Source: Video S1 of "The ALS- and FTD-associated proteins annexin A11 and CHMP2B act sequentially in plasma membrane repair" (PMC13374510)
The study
The authors damage the plasma membrane of cultured human CAL-51 cells (a breast cancer line) with a laser or a pore-forming toxin and test what ESCRT-III and annexin proteins do in its repair. CHMP2B is an ESCRT-III subunit; C-terminal truncations of it cause frontotemporal dementia.

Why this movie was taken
It compares four CHMP2B versions after the same laser damage. Clips run one after another in a single panel, with at least one title card: CHMP2B (wild type), then the disease truncations INT5 and Q165X, then INT5/C7α6 (INT5 fused to Helix6 of CHMP7, which carries a nuclear export sequence); the order is from the caption, with only the last clip confirmed by its label. Green: stably expressed, mEGFP-tagged CHMP2B version. Magenta: transfected mCh-PLCδ1-PH, marking the plasma membrane. A single pixel at the membrane is ablated with a multi-photon laser at T = 0 (arrowhead). Frames every 5 s; the clock is in seconds and the last clip ends at 1195 s. Scale bar 5 µm.

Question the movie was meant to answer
Does each CHMP2B version change its distribution after membrane damage, where, when and for how long?

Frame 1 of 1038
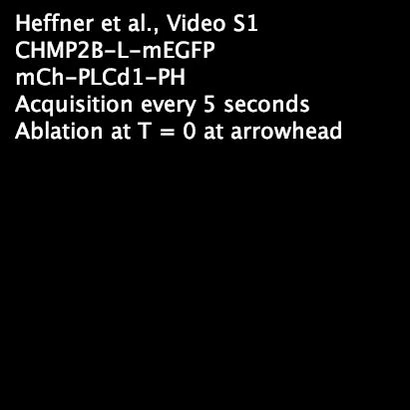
The system is the plasma membrane of a cultured human CAL-51 breast cancer cell and the ESCRT-III machinery that helps reseal it. ESCRT-III subunits, CHMP2B among them, normally rest in the cytoplasm as closed, autoinhibited monomers. From other work, a tear lets calcium flood in, annexins and other calcium sensors respond within seconds, and ESCRT-III then polymerises at the wound, where it is thought to constrict and shed damaged membrane before the ATPase VPS4 disassembles the filaments. VPS4 binds a motif near the C-terminus of CHMP2B, the end lost in the dementia truncations INT5 and Q165X, so those proteins may reach membrane but resist removal, or act there abnormally.

The experiment wounds one spot and asks whether each mEGFP-tagged version gathers there, how soon, and whether it leaves. The PH domain of PLCδ1 binds PI(4,5)P2, so mCh-PLCδ1-PH outlines the plasma membrane and can also reveal local lipid changes or shed membrane.

No cell is visible yet. This title card names CHMP2B-L-mEGFP, with no truncation listed, which supports wild type coming first; the "L" is probably a linker. The cell's resting state and its response to injury remain to be seen.

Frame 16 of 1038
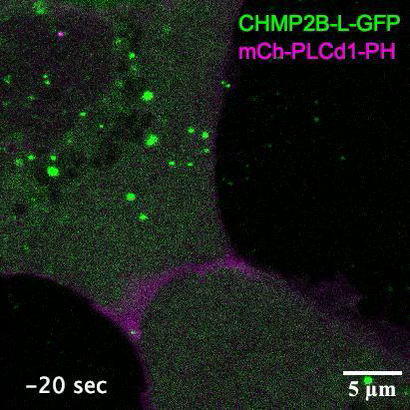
Before injury, wild-type CHMP2B sits mostly in a soluble reserve, as expected for closed ESCRT-III subunits: at -20 s it fills the cytoplasm evenly and forms no continuous coat at the plasma membrane. A dimmer rounded region in the upper cell is probably its nucleus, and small dark patches nearby are probably organelles that exclude the protein.

CHMP2B is also concentrated in scattered puncta of different sizes, so the resting pool is not all dispersed. These are probably endosomes, where ESCRT-III sorts cargo into internal vesicles, but clusters caused by expressing the tagged protein are possible, and no endosomal marker is present to decide.

mCh-PLCδ1-PH marks the cell margins and is strongest where two cells appear to meet; the broad band there probably reflects closely apposed or sloping membrane. Some of the probe is also cytosolic. New CHMP2B accumulation must be judged against these existing puncta.

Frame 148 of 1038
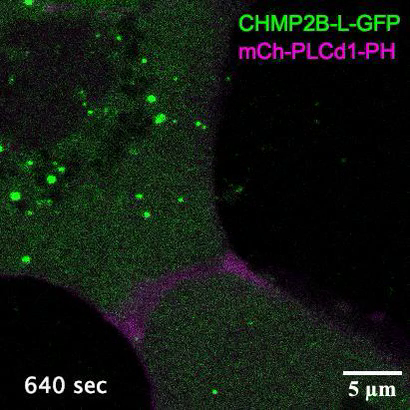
Wild-type CHMP2B answers the wound within seconds, builds a compact focus there, appears to cast part of it off and then lets go. The arrowhead at 0 s marks the free edge above the three-way junction; CHMP2B is faintly raised there at 10 s, forms a distinct spot by 20 s and peaks near 100 s at about 0.6 µm². This fits ESCRT-III assembling on damaged membrane from the soluble pool.

From about 90 s the focus draws out a short CHMP2B-bearing protrusion on the outer side of the cell, and by 120-140 s material lies detached outside the edge. A faint CHMP2B cloud then stays beside the cell, brighter than the dim spots that lay nearby before injury. This probably is shed damaged membrane carrying ESCRT-III, although the scission itself is not resolved. The remaining focus shrinks by 200 s and is gone by about 280 s, as VPS4-driven disassembly would allow.

A second, weaker focus flickers about 0.7 µm along the edge from 340 to 430 s, probably renewed assembly, though a passing endosome could look similar.

The larger puncta persist, the cytosolic pool falls only slightly, and the cell keeps its shape, consistent with resealing. mCh-PLCδ1-PH weakens broadly, probably from bleaching.

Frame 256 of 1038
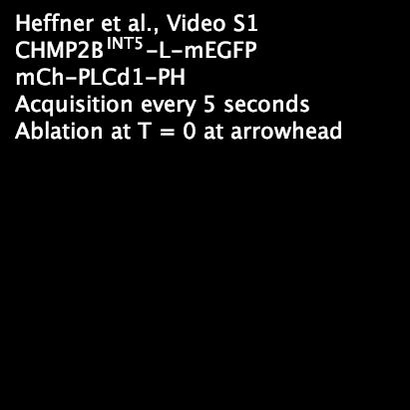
Wild-type CHMP2B stays in its resting pattern for the rest of its clip. From 640 to 1170 s no new focus forms at the wounded edge, so the response was confined to roughly the first seven minutes. Its CHMP2B left partly by what looks like shedding and probably also by filament disassembly, which this movie cannot separate.

The faint CHMP2B cloud just outside the wounded edge is still there at the end, dimmer than before. Cast-off membrane stuck beside the cell would behave this way.

The cytosolic pool dims only slowly, probably by bleaching, and the cells keep their shape and contact, which argues against continuing leakage. Several large puncta near the nucleus hold their places for minutes, while others shift or leave the optical section, as endosomes or expression-induced clusters could.

The next card names INT5, confirming the second clip. In INT5 the normal C-terminus, with its VPS4-binding motif, is lost, so impaired disassembly predicts longer retention at the wound; no INT5 cell is visible yet.

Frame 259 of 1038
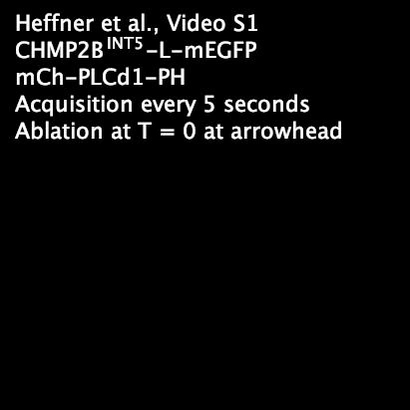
The INT5 cells have not yet appeared: the title card is unchanged, so this interval adds no evidence about how the truncated protein rests or responds to injury.

The comparison to make once they appear starts before the wound. The C-terminal region lost in INT5 also helps hold ESCRT-III subunits closed in the cytosol, so the truncation could leave CHMP2B more open and already on membranes, with a smaller soluble pool and more puncta or plasma-membrane signal than wild type. In other work, the dementia truncations build up on enlarged, abnormal endosomes. A resting coat of that kind would make any wound response harder to read, because new recruitment would have to be separated from protein already there.

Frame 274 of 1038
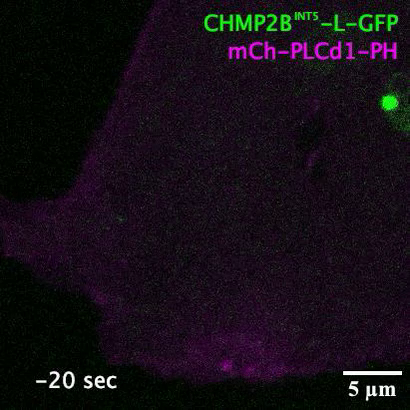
Before injury, INT5 sits on swollen compartments and leaves little protein in the cytoplasm. At -20 s its cytosolic signal is far fainter than in the wild-type clip. Most visible INT5 lies in a very bright body about 1.5 µm across, pressed against dimmer round compartments roughly 2 µm wide. These have brighter rims and darker centres, so they are probably enlarged endosomes coated with INT5 rather than the nucleus.

This fits the prediction of a membrane-bound resting pool. In neurons, INT5 is stably incorporated on endolysosomes because it cannot recruit VPS4 to release it (PMC6262218). The bright body itself could be another coated compartment or an aggregate, and differences in expression or display could exaggerate the scarcity in the cytosol.

INT5 forms no coat at the plasma membrane, and only one small dim punctum lies near the cell's tapered extension. mCh-PLCδ1-PH outlines the free edges and marks a patch on the lower margin, possibly folded or ruffled membrane. With so little cytosolic INT5, any new focus should stand out.

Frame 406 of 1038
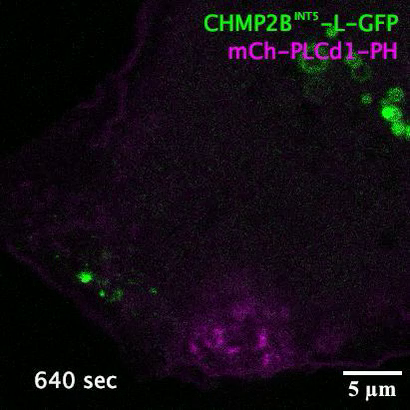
INT5 reaches the wound late, over a wide area, and lets go only slowly. The arrowhead marks the concave margin beside the tapered extension. No INT5 gathers there for about 40 s; at 50-60 s a faint haze appears some 3 µm inside the margin, then strengthens and draws onto the edge over the next 100 s. It breaks into puncta by about 200 s, peaks near 230 s and is concentrated in a bright body with smaller satellites by 320 s. At 640 s a little over half the peak signal remains, with bleaching probably part of the fall, whereas wild type had emptied its first focus by about 280 s. Polymers that cannot engage VPS4 would persist this way; INT5 held on internalised damaged membrane would look similar.

mCh-PLCδ1-PH falls at the wounded margin by about a fifth within 10 s and by half by 100 s, sooner and further than at the opposite margin, and partly returns by 280 s. Calcium entry can trigger PI(4,5)P2 hydrolysis after membrane damage (PMC8755444), but a change in margin geometry is possible.

The margin spreads past the deposit, so the cell has probably resealed. More INT5-rimmed compartments enter the section deeper in the cell.

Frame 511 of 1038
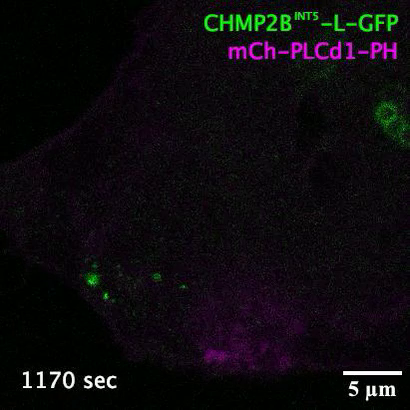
INT5 remains at the wound to the end of its clip, more than 18 minutes after it first gathered there, but the deposit thins. From 640 to 1170 s the main body shifts by less than about 1 µm and the deposit loses roughly half its signal. The deeper endosome cluster dims as well, so bleaching and focus probably account for part of this; slow clearance is also possible. INT5 is therefore held on a long-lived assembly or membrane remnant that the cell removes slowly at best. This keeps the contrast with wild type and fits failed VPS4 disassembly, although turnover cannot be measured here.

A few satellites persist, another appears deeper in the cytoplasm by 910 s, and one looks like a tiny ring by 1170 s. INT5 may therefore coat vesicles, either internalised damaged membrane or endosomes.

The bright body in the deeper cluster now resolves into a hollow, INT5-rimmed compartment, supporting a swollen endosome over a solid aggregate; focus change probably exposes this. The margin keeps remodelling without collapse, consistent with resealing. mCh-PLCδ1-PH patches rearrange and fade, partly through bleaching or focus.

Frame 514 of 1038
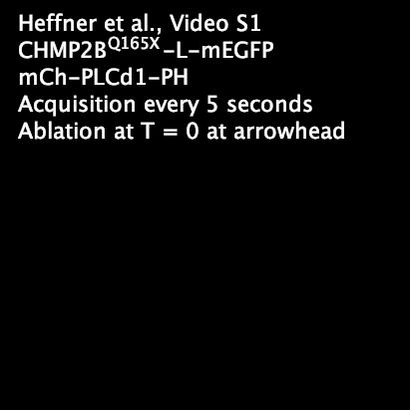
No Q165X cell has appeared yet. The INT5 clip has ended with INT5 still held at the wound, though dimmer than at its peak, and this card confirms that Q165X comes third.

Q165X puts a stop codon at position 165 of the 213-residue CHMP2B, so it removes about 49 residues. INT5 loses 36 and gains a single valine (PMC6262218). Both therefore lack the C-terminal VPS4-binding motif, and Q165X also loses a short stretch that INT5 keeps. This makes it a useful second test: if Q165X also gathers slowly, lingers at the wound and leaves little protein in the cytosol, the shared loss of the C-terminus is the likely cause, rather than something peculiar to INT5 or to that one cell. If Q165X clears, or is not recruited at all, the failed-VPS4 explanation alone would be too simple, and the extra missing residues or expression level would need considering.

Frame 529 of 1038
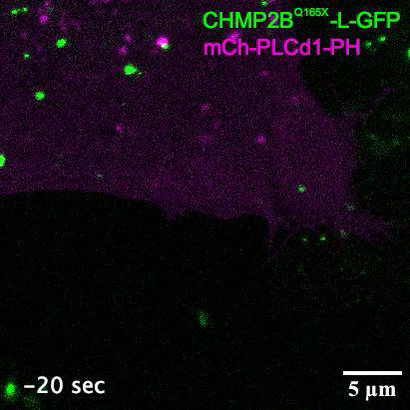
Before injury, Q165X sits mainly in discrete puncta and leaves little detectable protein in the cytosol. At -20 s the cytoplasm is almost empty of it between bright spots up to about 1 µm across. The low soluble pool resembles INT5 rather than wild type, so the shared C-terminal loss probably causes it, although expression and display differences could contribute. Without VPS4 to recycle them, subunits may stay trapped on endosomes. Aggregates would look similar, and no hollow rims are resolved here.

Q165X forms no coat along the cell margin, so new recruitment should be readable against the scattered puncta. Neighbouring areas without mCh-PLCδ1-PH also contain Q165X puncta, probably in untransfected cells of the stable line.

mCh-PLCδ1-PH spreads across the cell without a sharp rim, probably because the section lies near the flat basal membrane or because much of the probe is cytosolic. Its few puncta mostly lack Q165X; one lies directly beside a Q165X spot, so the two mark largely separate structures.

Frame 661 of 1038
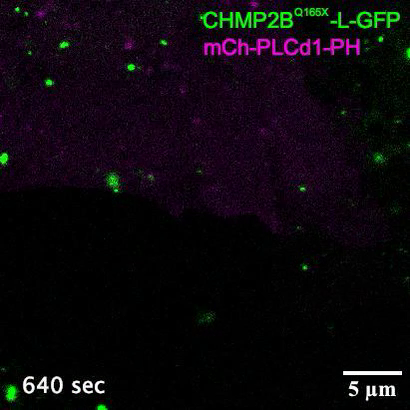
Q165X gathers late at the wound and stays there, repeating the INT5 pattern. The arrowhead marks the lower free margin. Nothing gathers there for about a minute; a faint haze appears just inside the edge at 70-80 s, is compact by 140 s, and is a bright body more than 1 µm across by about 260-350 s. It persists at 640 s with a small bright spot on its margin side. A weaker focus develops about 3 µm further along the margin from roughly 300 s. The deposit fluctuates in opposition to a large punctum elsewhere, as if the two lie at different depths, so part of the rise is probably refocusing.

Wild-type CHMP2B had a spot within 20 s and had lost it by about 280 s, so late arrival and retention by both truncations point to their shared C-terminal loss. Failed VPS4 engagement would explain retention, and the scarce soluble pool may explain the delay. Q165X-coated endosomes collecting there remain possible.

Most existing Q165X puncta persist, so that pool is not visibly drained. The nearby margin holds its shape, consistent with resealing, and mCh-PLCδ1-PH shows no matching enrichment while dimming broadly, probably from bleaching.

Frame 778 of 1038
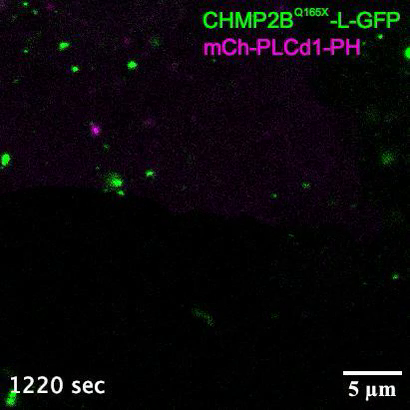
Q165X stays at the wound to 1220 s, nearly 19 minutes after its first haze appeared there. The main deposit moves by less than about 0.5 µm and does not fade; if anything it grows late in the clip, despite bleaching elsewhere, although focus varies. Assembly therefore seems to match or exceed removal. The deposit becomes more irregular, with a brighter core and small satellites toward the margin. The weaker focus about 3 µm along the margin persists too and becomes more distinct. Both truncations hold on where wild type let go, which strengthens the case for failed VPS4-driven disassembly. A stable aggregate or Q165X-coated endosomes clustered at repaired membrane would look similar.

Several of the larger Q165X puncta elsewhere hold their places, while others move or leave the section, so loss from the endosome-like pool is not evident. The margin near the deposit keeps its shape, consistent with lasting resealing.

A bright mCh-PLCδ1-PH punctum enters the section near 900 s, travels about 3.5 µm in 90 s and then stays 4-5 µm deeper than the deposit to the end. It is probably an endocytic vesicle; it never joins the deposit, so it gives no evidence that the retained Q165X sits on PI(4,5)P2-rich membrane.

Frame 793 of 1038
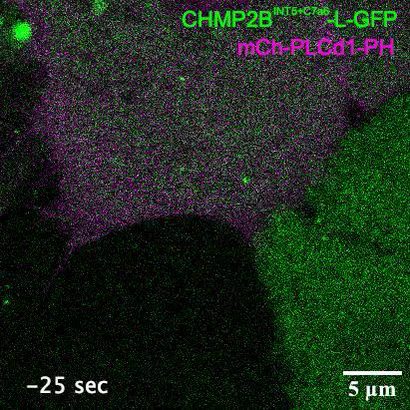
INT5/C7α6 rests as a largely soluble pool before injury, closer to wild type than to INT5 or Q165X. At -25 s it is spread evenly through the mCh-PLCδ1-PH-expressing cell, with only a few small puncta and no coat at the margin. A neighbour lacking the PH probe, probably untransfected, holds a much stronger diffuse pool, clearly above the cell-free gap, so expression varies between cells. A bright body nearly 2 µm across near the cell's far side shows that some protein still clusters, on an endosome or as an aggregate.

The CHMP7 helix therefore probably restores solubility, either through nuclear export or by helping to hold the subunit closed. No clearly outlined nucleus lies in view to test export, and the noisy, probably brightened display exaggerates faint signal. The wound should help separate two effects: a larger pool could speed recruitment, but clearance also depends on disassembly. mCh-PLCδ1-PH is diffuse, giving no sharp rim.

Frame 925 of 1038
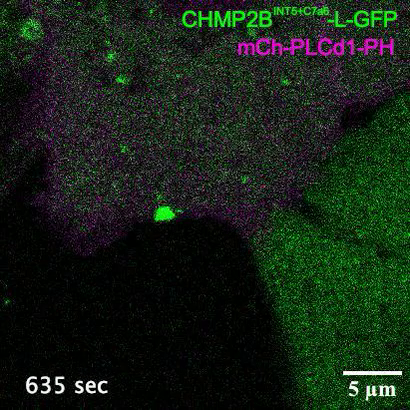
INT5/C7α6 is recruited to a compact site on the concave free margin and stays there, so restoring a soluble pool has not restored clearance. A small cluster, absent before injury, becomes distinct at about 45 s, strengthens steadily from 75 s and nears its full brightness by about 215-300 s. It remains a very bright body about 1.5 µm across at 635 s. This is probably the wound, though no arrowhead shows in these frames. It appears later than the wild-type spot but before the hazes of INT5 and Q165X, as a larger mobile pool might allow; one wound each cannot settle this.

Wild-type CHMP2B had let go by about 280 s. CHMP7 Helix6 carries a nuclear export signal but no functional VPS4-binding motif (PMC8324300), so filaments may assemble from the mobile pool without efficient disassembly. An aggregate or coated internalised membrane remains possible.

Accumulation is more compact than INT5's initial haze, although wound size could differ. The soluble pool is not visibly exhausted. The nearby margin holds and the adjacent corner broadens, consistent with resealing, while mCh-PLCδ1-PH shows no matching enrichment. The body near the far side alternates between solid and rim-like as focus shifts, favouring a swollen endosome.

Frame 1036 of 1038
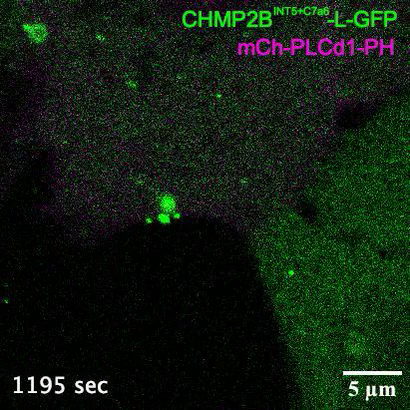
INT5/C7α6 is still held at the probable wound at 1195 s, but its single deposit has been remodelled into several bodies. From about 725 s the compact mass becomes lobed, and separate pieces appear along the edge by 800 s. By 1195 s a rounded body over 1 µm across sits about 1.3 µm inside the margin, with a smaller body and two satellites left along the edge. Together they cover at least as much area as the original mass, so the protein has been rearranged rather than cleared. Coated damaged membrane may be moving inward while other pieces stay at the surface, perhaps as unshed buds; fragmentation of a polymer mass is also possible. The inner body looks dimmer and grainier at the end, which could be partial loss or focus.

INT5/C7α6 also remains soluble in the cytosol, so a mobile reserve does not ensure clearance. All three C-terminally altered versions persist where wild type let go, supporting failed VPS4 engagement, although each clip shows only one wound.

The margin beside the deposit holds, consistent with resealing. mCh-PLCδ1-PH fades broadly, probably from bleaching, without marking the deposit.

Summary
ESCRT-III subunits rest in the cytosol, polymerise on damaged membrane and are normally recycled by VPS4, which binds the CHMP2B C-terminus (known from other work). Here wild-type CHMP2B rests as a soluble pool plus puncta. It forms a spot at the wound within 20 s, peaks near 100 s, appears to shed material outside the cell at about 90-140 s, and is gone by about 280 s. A weaker focus flickers beside it at 340-430 s; the resting pattern then holds to 1170 s.

INT5 and Q165X have little soluble protein and lie mainly on swollen compartments (INT5) or many puncta (Q165X). Both gather late, INT5 as a wide haze from 50-60 s and Q165X from 70-80 s, then condense and remain to 1170 s and 1220 s. INT5/C7α6 is largely soluble again and appears at about 45 s, yet it persists as several bodies at 1195 s. Failed VPS4 engagement probably explains retention. The cells keep their shape, consistent with resealing, though no leakage dye tests it here.

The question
Yes, for one wound per version. All four form a new focus at or just inside a free margin. An arrowhead at 0 s marks that site in the first three clips; the corresponding frame of the last clip was not available. The wild-type focus is early and brief (clip frames 17-255). INT5 (273-511) peaks near 230 s, keeps a little over half its signal at 640 s and roughly 30% at the end, with bleaching and focus contributing. Q165X (529-777) does not fade and may still be growing. INT5/C7α6 (793-1037) plateaus within about five minutes and is rearranged without clear loss. None visibly drains its existing puncta.

The authors' propidium iodide movie supports the wild-type timing in another cell: dye near the wound peaks at 5 s and falls steeply by 25 s, while CHMP2B appears at 15-20 s, peaks near 35 s and is mostly gone by 295 s, with small remnants to about 545 s. If the truncation-expressing cells seal as fast, INT5 and Q165X arrive after sealing. Expression, display and focus differ, so amounts cannot be compared.

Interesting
1. Wild-type CHMP2B draws out an outward protrusion that detaches and leaves a lasting cloud beside the cell, whereas no comparable release was noticed with the altered versions. Shedding is likely but scission is not resolved. Faster imaging with an extracellular membrane dye, or correlative electron microscopy, would test it.

2. INT5/C7α6 regains a soluble pool but not clearance, so resting solubility and removal from wounds seem separable. CHMP7 Helix6 has no functional VPS4-binding motif (PMC8324300). I am moderately confident, from one wound. Adding such a motif, or inhibiting VPS4 in wild-type cells, would test the mechanism; photobleaching would measure turnover. Its late split into an inner body and edge pieces is clear, but the cause is not.

3. In the INT5 clip mCh-PLCδ1-PH drops at the wound before INT5 arrives and partly returns by 280 s. Calcium-driven PI(4,5)P2 hydrolysis is a candidate (PMC8755444), with low confidence because geometry also changes and wild type shows no such dip. A lipid-independent membrane marker and a calcium reporter would decide.

